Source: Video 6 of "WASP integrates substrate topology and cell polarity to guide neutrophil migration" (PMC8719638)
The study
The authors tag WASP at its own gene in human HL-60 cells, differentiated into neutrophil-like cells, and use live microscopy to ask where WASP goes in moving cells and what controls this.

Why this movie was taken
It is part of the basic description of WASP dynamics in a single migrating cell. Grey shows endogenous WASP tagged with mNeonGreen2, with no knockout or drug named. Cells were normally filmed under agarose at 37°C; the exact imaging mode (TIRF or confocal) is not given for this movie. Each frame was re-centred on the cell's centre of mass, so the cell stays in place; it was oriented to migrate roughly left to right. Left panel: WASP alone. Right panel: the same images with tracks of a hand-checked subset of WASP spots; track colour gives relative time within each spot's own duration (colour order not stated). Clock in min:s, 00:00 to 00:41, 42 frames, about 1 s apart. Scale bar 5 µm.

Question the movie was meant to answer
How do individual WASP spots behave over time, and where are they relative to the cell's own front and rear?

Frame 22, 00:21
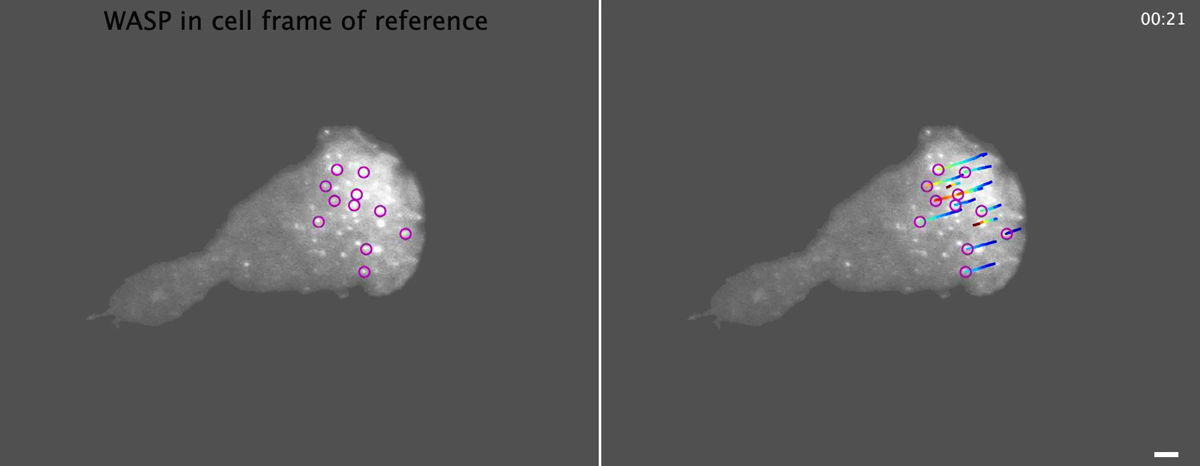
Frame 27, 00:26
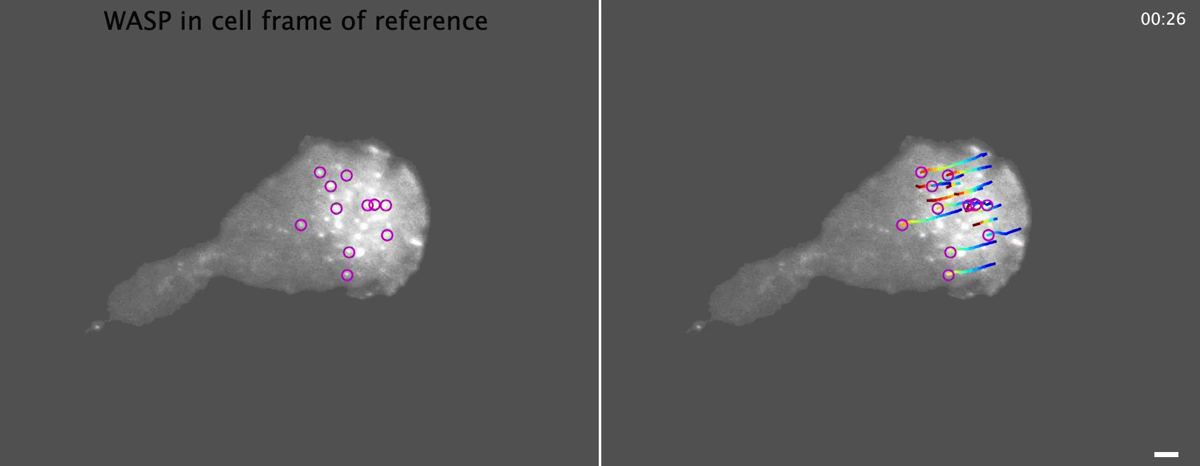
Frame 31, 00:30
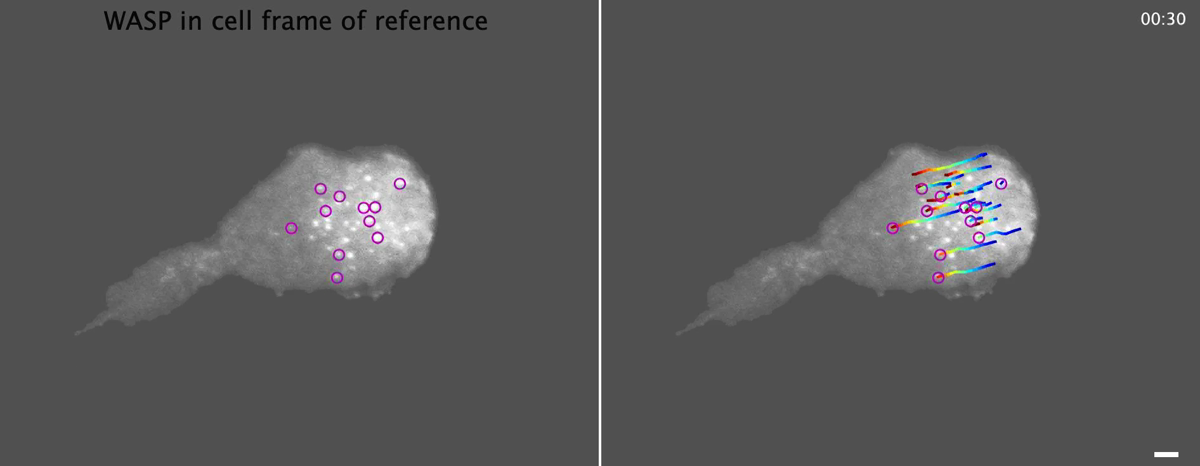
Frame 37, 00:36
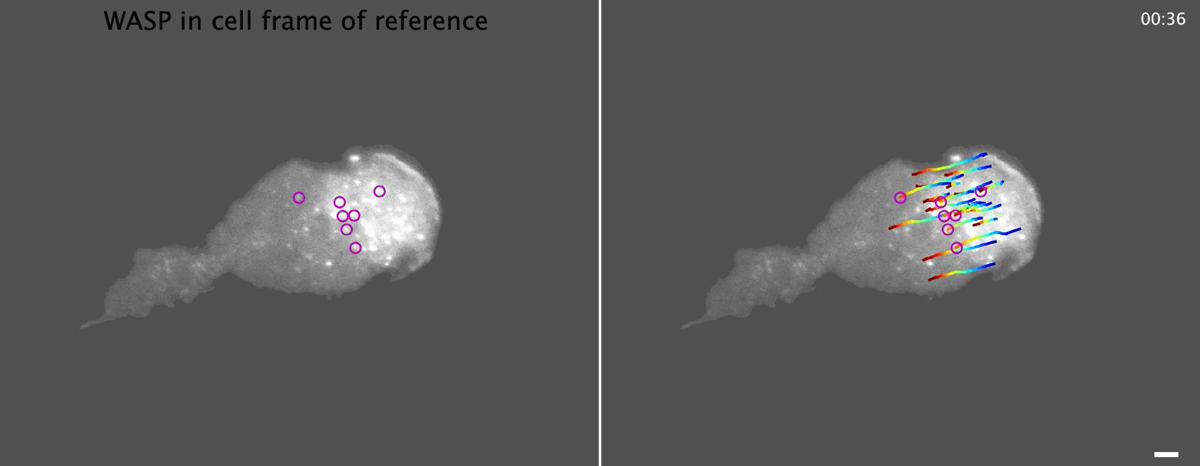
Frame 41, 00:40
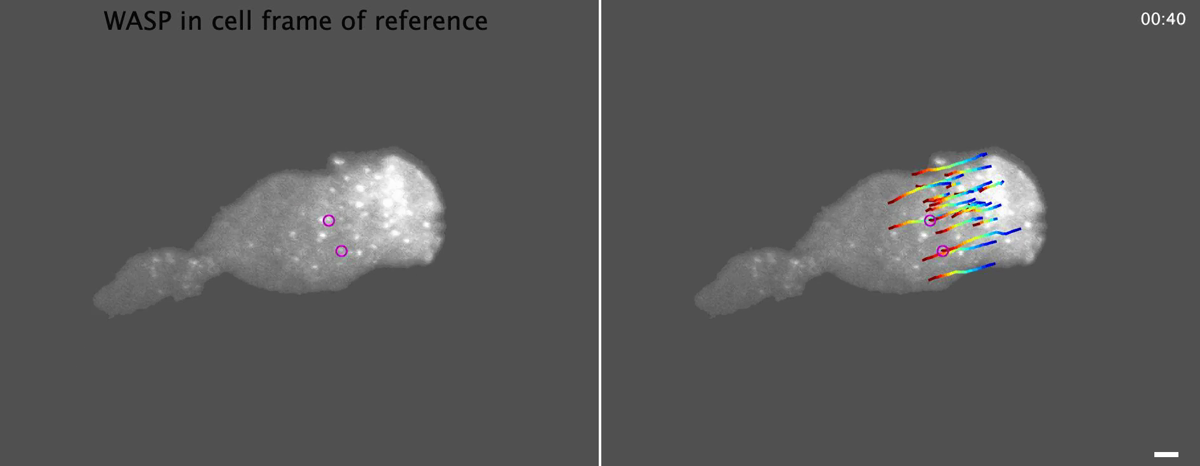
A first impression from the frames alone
Spots slip back in shared bursts while the leading edge keeps a steady lead over them. Seen: all tracked spots speed up (00:19-00:21, 00:31-00:33) and slow down (00:26-00:30) together. The leading edge keeps a nearly constant lead over the spots from about 00:26. The cell lengthens before the second burst and shortens during it. Inference: if the spots are substrate-fixed, WASP spots act as built-in position markers. They show a front that advances steadily while the rear and cell centre catch up in steps. The alternative is pulsed actin flow dragging spots and edge together.

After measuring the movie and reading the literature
Shared spot slips mirror changes at cell's rear
In one moving cell the WASP spots stay put on the glass, and their apparent shared backward bursts come from re-centring the picture when the outline of the cell's rear changes: once by a brief pull-in of the rear margin, and once mainly because thin tail threads vanish.

In this movie every tracked WASP spot appears to slip rearward in shared bursts. The first reader took this as a steady front with a rear that catches up in steps.

The shared slip is real in the pixels: two methods agree in 41 of 41 intervals. It is also what the display must produce. Each outline was aligned on its centre of mass, and the slip lies on a whole-pixel lattice. With it removed, front spots are static, -0.02 +/- 0.03 µm/s, as the paper reports for spots on glass. There is no outside landmark here, but pulsed flow of the spots is very unlikely. Rounding adds only 0.011 of the 0.061 variance in slip, so most of it follows true changes of the outline.

Those changes are at the rear (r 0.90), not the front (r 0.14). The front advances linearly from frame 22, at 0.985 µm/s, but was slower earlier, 0.76. Its distance to a fixed spot is not constant; it grows by 10.9 µm over frames 26-37.

The two bursts differ. At clock 31-33 s the rear margin steps forward at about 1.7 µm/s, against about 0.5 before and after, at 3 of 4 intensity levels and 4 of 4 opening radii. The fourth level shows no step. Yet the uropod interior keeps to 0.66 µm/s, and a control burst injected there was recovered. So the margin moved and the interior did not. Retraction and lifting out of the imaging plane cannot be told apart.

At 18-21 s, thin tail filaments vanish. The burst is absent after radius-8 opening and in the intensity-weighted centroid, but radius 4 keeps it and the line-median rear speed is mixed. I read it as mainly filament loss, not firmly. The length gain before the second burst is mostly filament too.

Beneath this is a slow mismatch: the uropod outruns the front at 6-23 s, then lags it at 28-41 s.

So a real rear-margin step is found in 1 of 2 bursts in 1 cell, and a stepping uropod interior in 0 of 2. Two other cells do not show rear-dominated bursts. No myosin or adhesion marker exists here, so cause is untested. The paper, in the parts opened, plots no speeds over time. Steady HL-60 fronts and separable uropod retraction are known. The remainder is a modest, single-cell case of a known kind.

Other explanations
A) First reader: fixed spots, steady front, rear catching up in steps. Fixed spots: supported. Steady front: from frame 22 only. Stepping rear: margin in 1 of 2 bursts, interior in 0 of 2. As a general statement about this cell, about 20%.
B) Entirely artefact (rounding, filaments, threshold): about 20%. FOR: burst 1; level 98. AGAINST: rounding is only 0.011 of 0.061 of the variance; burst 2 survives levels 86-94, all opening radii and intensity weighting.
C) Pulsed actin flow dragging spots: about 2%. Front spots move -0.02 +/- 0.03 µm/s and flow would not give whole-pixel steps. Limit: the substrate frame is built from the spots, so it relies on the lattice and on the published stationarity.
D) Uneven timing or a brightness flicker at burst 2: about 1%. Front speed is ordinary there (1.05, 0.98 µm/s) and body and uropod brightness drift smoothly.

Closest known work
Nearest opened: PMC8719638 (source; passages, Figs. 1, 5, S5): same fixed spots and same centred frame; left over is the front/rear speed over time in this one cell.
PMC9033267 (opened, passages): HL-60 leading edge always advances, with small brief fluctuations; same steady front, no front-rear comparison in the passages read.
PMC3808352 (opened, passages): neutrophil uropod retraction is a separate RhoA/myosin step, with normal front extension when it fails; same separability, perturbation study, no second-scale steps in the passages read.
PMC7380942 (not opened, abstract): distinct leading- and trailing-edge Rho GTPase dynamics coordinated by waves; signalling study.
Tsai et al. 2019, Dev Cell, front-rear coupling by myosin II in neutrophils: seen in a reference list, not returned by a title search, not in the open collection under the id I tried. A lead only.
Left as new: one rear-margin step and one slow front/uropod mismatch in one cell.

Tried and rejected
My own first reading, that both bursts are almost wholly artefact, was narrowed after checks: the rear margin does step in burst 2. Also rejected: tail-tip speed as a rear measure, because filaments enter and leave the mask by up to about 5 µm per frame; threshold 92 on the raw mask, whose centroid wanders 2.2 px. Measurements that are unstable: opening at radii 4-14 creates larger false rear jumps at clock 12-15 s (2-4 µm/s), so burst 2 is not the largest step at any radius; line-median rear speed ranks burst 2 first only at level 94. Circle tracking was noisier than voting. First uropod tracker gave no output. V3 +EDTA speed correlations not used: no net displacement and front SD of 0.02-0.025, probably clipped by my crop.

